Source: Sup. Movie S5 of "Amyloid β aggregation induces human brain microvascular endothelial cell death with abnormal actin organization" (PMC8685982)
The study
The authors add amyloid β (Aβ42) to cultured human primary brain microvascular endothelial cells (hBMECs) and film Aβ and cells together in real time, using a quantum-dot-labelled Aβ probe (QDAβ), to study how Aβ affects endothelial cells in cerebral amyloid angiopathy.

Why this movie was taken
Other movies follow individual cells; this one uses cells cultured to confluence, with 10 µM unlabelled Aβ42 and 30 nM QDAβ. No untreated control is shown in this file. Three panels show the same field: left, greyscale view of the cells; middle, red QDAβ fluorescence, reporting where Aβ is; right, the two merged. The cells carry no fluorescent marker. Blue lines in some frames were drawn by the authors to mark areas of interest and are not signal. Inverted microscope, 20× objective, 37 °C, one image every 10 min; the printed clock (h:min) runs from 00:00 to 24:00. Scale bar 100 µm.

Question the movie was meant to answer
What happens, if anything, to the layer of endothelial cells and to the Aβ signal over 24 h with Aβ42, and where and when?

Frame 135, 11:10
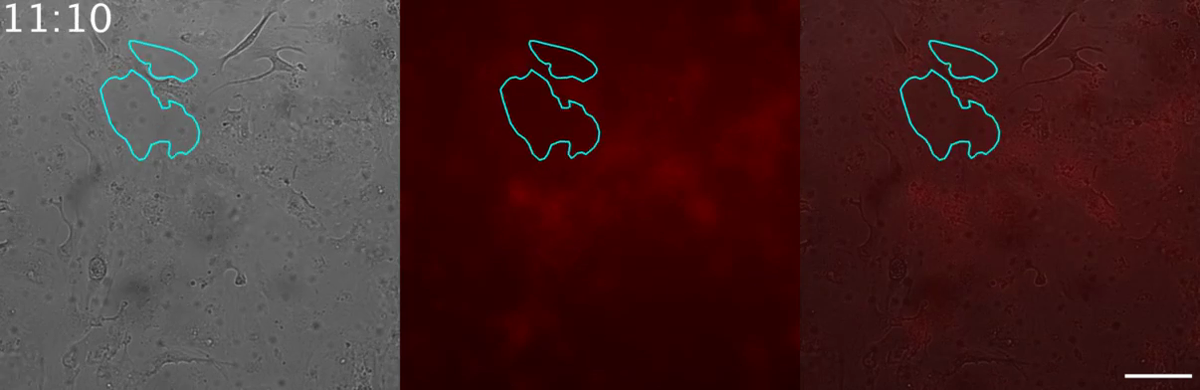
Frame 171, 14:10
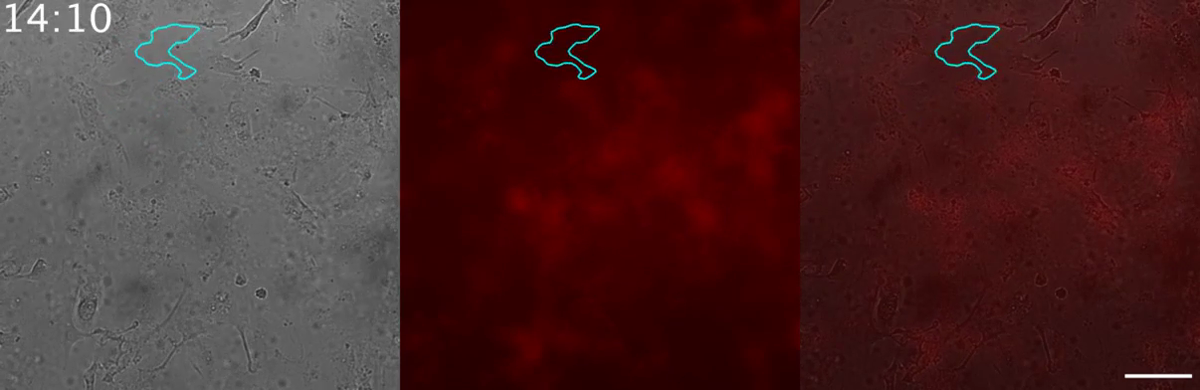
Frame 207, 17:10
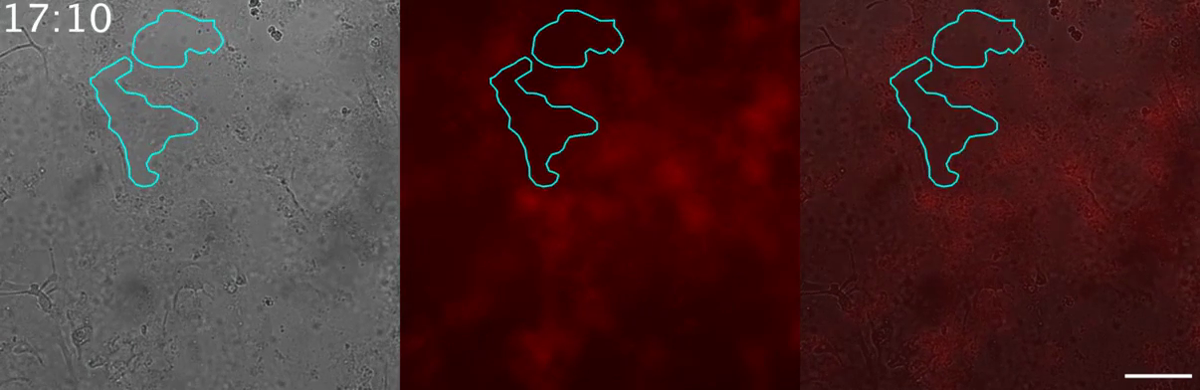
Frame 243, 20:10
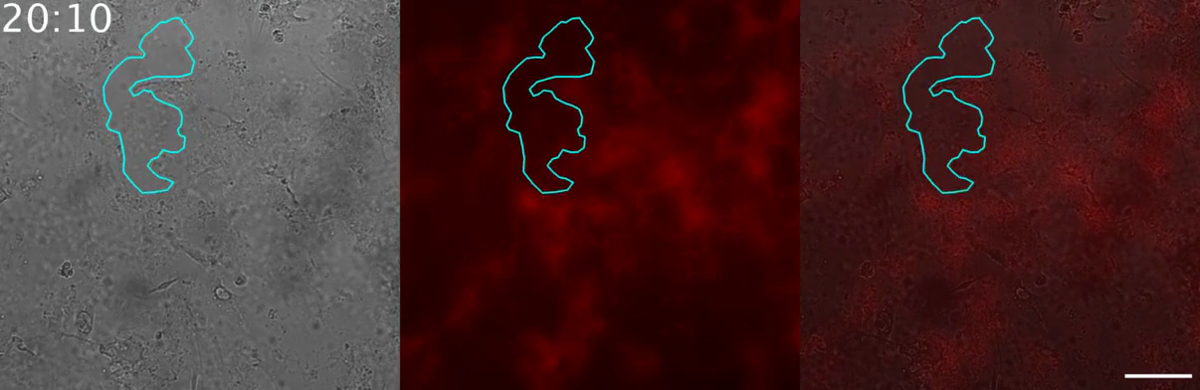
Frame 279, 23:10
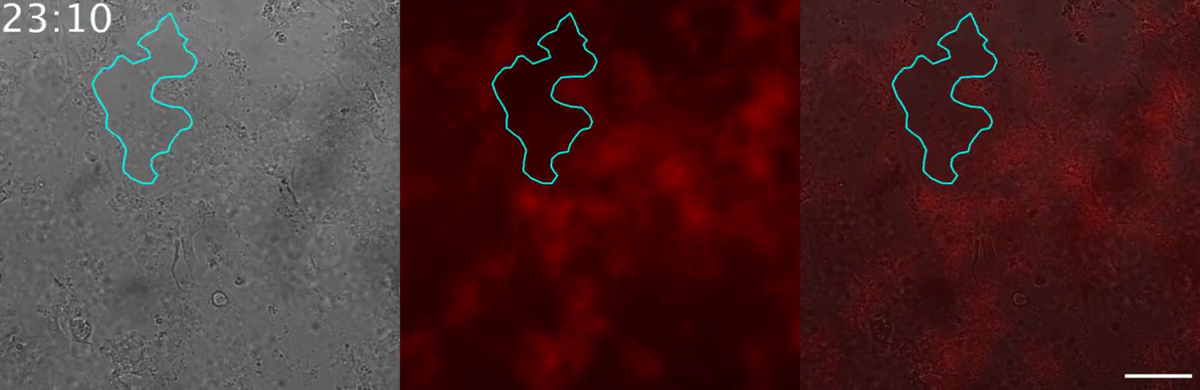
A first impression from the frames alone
The smooth 'gap' stays clean although exposed substrate should collect Aβ, so moving cell margins may sweep it clear or still cover it. Seen: for 13 h the outlined interior stays smooth and dim while grain and QDAβ rise around it, and its border swings in and out by tens of µm. The same study reportedly shows Aβ coating open substrate when Aβ42 is present. A bare area open this long should therefore become granular. Inference: thin lamellae repeatedly cross it and remove or internalise Aβ, or the outlined shape is itself a very thin, mobile, Aβ-free cell or lamella, or the area was covered until recently. Each reading changes what the authors' line means.

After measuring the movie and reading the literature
Cell-layer "hole" is Aβ-poor, not swept clean
The one gap outlined in an amyloid-treated endothelial layer collects less amyloid than its surroundings, but most of it slowly turns grainy and its smoothness is mostly about what its dim amyloid signal predicts, so this movie gives no good reason to think cell edges sweep it clean.

The first reader saw an outlined opening that stays smooth and dim while amyloid builds up around it, and suggested that moving cell edges sweep it clean or still cover it. First the limits: this is one hole in one movie, with no membrane marker, no depth information and no cell-free well. What the outline encloses, and why it is amyloid-poor, cannot be settled here.

The contrast is real. The outline shape contains less grain than any of 1709 other placements from 11 to 24 h, and about the lowest red from 15 h. But the patch was already smoothest at 8-10 h, before it was outlined, and 20 of 493 tiles elsewhere are as smooth as its median. "Clean" holds only for the top lobe. The lower lobe gains grain 2.6-fold, like the far field (2.2-fold). Nor was it open throughout: cells lay over the lower and left lobes at 13-15 h.

The argument that bare substrate must become granular fails in Movie S3 at the same dose: one of three never-crossed boxes stayed fairly smooth. Sweeping predicts the reverse of what the moving cell there left behind: two of two vacated boxes turned granular. In the hole, a local rise and fall of red is no commoner than outside (9 of 65 tiles against 472 of 1370). One measure does favour sweeping: 22% of grainy pixels in the hole later turn smooth, against 2.8% outside. A departing cell carries its own texture away, so this is ambiguous.

A simpler reading is that amyloid is patchy and sparse over the hole. Outside the hole, dimmer ground is smoother (correlation 0.64 over 493 tiles), and 28 of 33 hole tiles fall in brightness bins where hole and outside grain are similar. Against this, five hole tiles are much smoother than their brightness predicts, the smoothness precedes the dimness, and in S3 brightness predicts grain poorly. A very thin cell remains possible.

Why amyloid is sparse there is untested. The same group found that Aβ42 gathers at moving cell edges and at a wound edge in another cell type, which would leave a gap poorer; that is inference here. Source Fig. 3 shows the dim hole without comment, and Fig. 2A shows similarly uneven ground. The first reader raised a fair doubt about the outline, but the movie does not point to active clearing.

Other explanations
1. Cell margins sweep or internalise Aβ (the finding): about 7%. Test needed: ground that gains Aβ and loses it as a margin passes; not resolvable here.
For: margins cross at 13-15 h; in the final hole 395 of 1802 pixels (22%) grainy at 10-19 h end smooth, against 3092 of 109114 (2.8%) outside. But cells are themselves textured, so this shows cells leaving, not Aβ leaving.
Against: local red rises and then falls by >5% (relative to the outside median, hourly) in 9 of 65 hole tiles and in 472 of 1370 outside tiles, so there is no excess in the hole; blurred red could hide small events. In S3, 2 of 2 boxes inside the arc vacated by a moving cell became granular after 8 h (1.36 to 4.78; 1.41 to 6.02), more than the smooth box it never crossed. One cell only. In S5 margins slow by 20-24 h while top-lobe grain stays near 2; weak, since the paper says aggregation has saturated by then.

2. The outline is a very thin cell or lamella: about 15%. Untested: needs a membrane dye.
For: smooth before 11 h, when the layer is said to have had no holes; lower-lobe texture keeps changing until about 19.5 h (could also be settling aggregate); 5 of 33 tiles smoother than their dimness predicts.
Against: texture fixed after 20 h (1-h correlation 0.84-0.91); no edge seen crossing then.

3. Covered until recently: about 10% as main cause. For: lower and left-mid lobes covered at 13-15 h. Against: total outlined time does not predict grain (Spearman 0.11, p = 0.40, 61 tiles); pixels outlined continuously for at least 10 h are the smoothest (1.91, but only 370 px in one region).

4. Selection by the authors, focus or compression as whole cause: about 8%; selection certainly contributes. Against: red, in a separate channel, is also lowest from 15 h.

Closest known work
Nearest: PMC7297742 (opened, passages; figures not seen). Same group, PC12 cells, 20-25 µM Aβ42 with QDAβ. Aβ42 starts preferentially where membrane protrusions form; in a scratch wound a band about 100 µm wide forms at the wounded edge; cytochalasin D reduces it. Same: live QDAβ, Aβ concentrated with active cells beside an open gap. Differs: cell type, mechanical scratch, poly-D-lysine. Left as new: only the measurement, in one endothelial hole, that the gap is Aβ-poor yet mostly turns grainy.

PMC5691206 (opened): advancing cells ingest microparticles, clearing the substrate and forming a particle-filled rim. Same: the mechanism proposed by the finding. Differs: beads, spreading aggregates; I did not test for a loaded rim in S5.

PMC2195451 (not opened; abstract): phagokinetic-track assay, a lead only.
PMC8685982 (source, opened): shows the hole, makes no clearing claim.

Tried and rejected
- Ring grain jumps when the outlines appear, so it is not used for timing; the far field is the reference.
- Unmasked medians in a check biased grain and red low where outlines cross; redone with line pixels removed.
- Automatic crossed/never-crossed mask in S3 included dirt and aggregates; rejected. It would have shown more grain on crossed ground.
- S3 'ring interior' box contained an arrowhead; replaced by two boxes with white marks masked.
- Red-grain correlation was NaN; recomputed.
- My first draft said red in the hole falls almost steadily with no rise-and-fall. At tile level 9 of 65 show one, fewer than outside; wording corrected.
- S1 clean-patch map includes annotations; only the near absence of clean area is used. Grain is not compared in absolute units between movies.

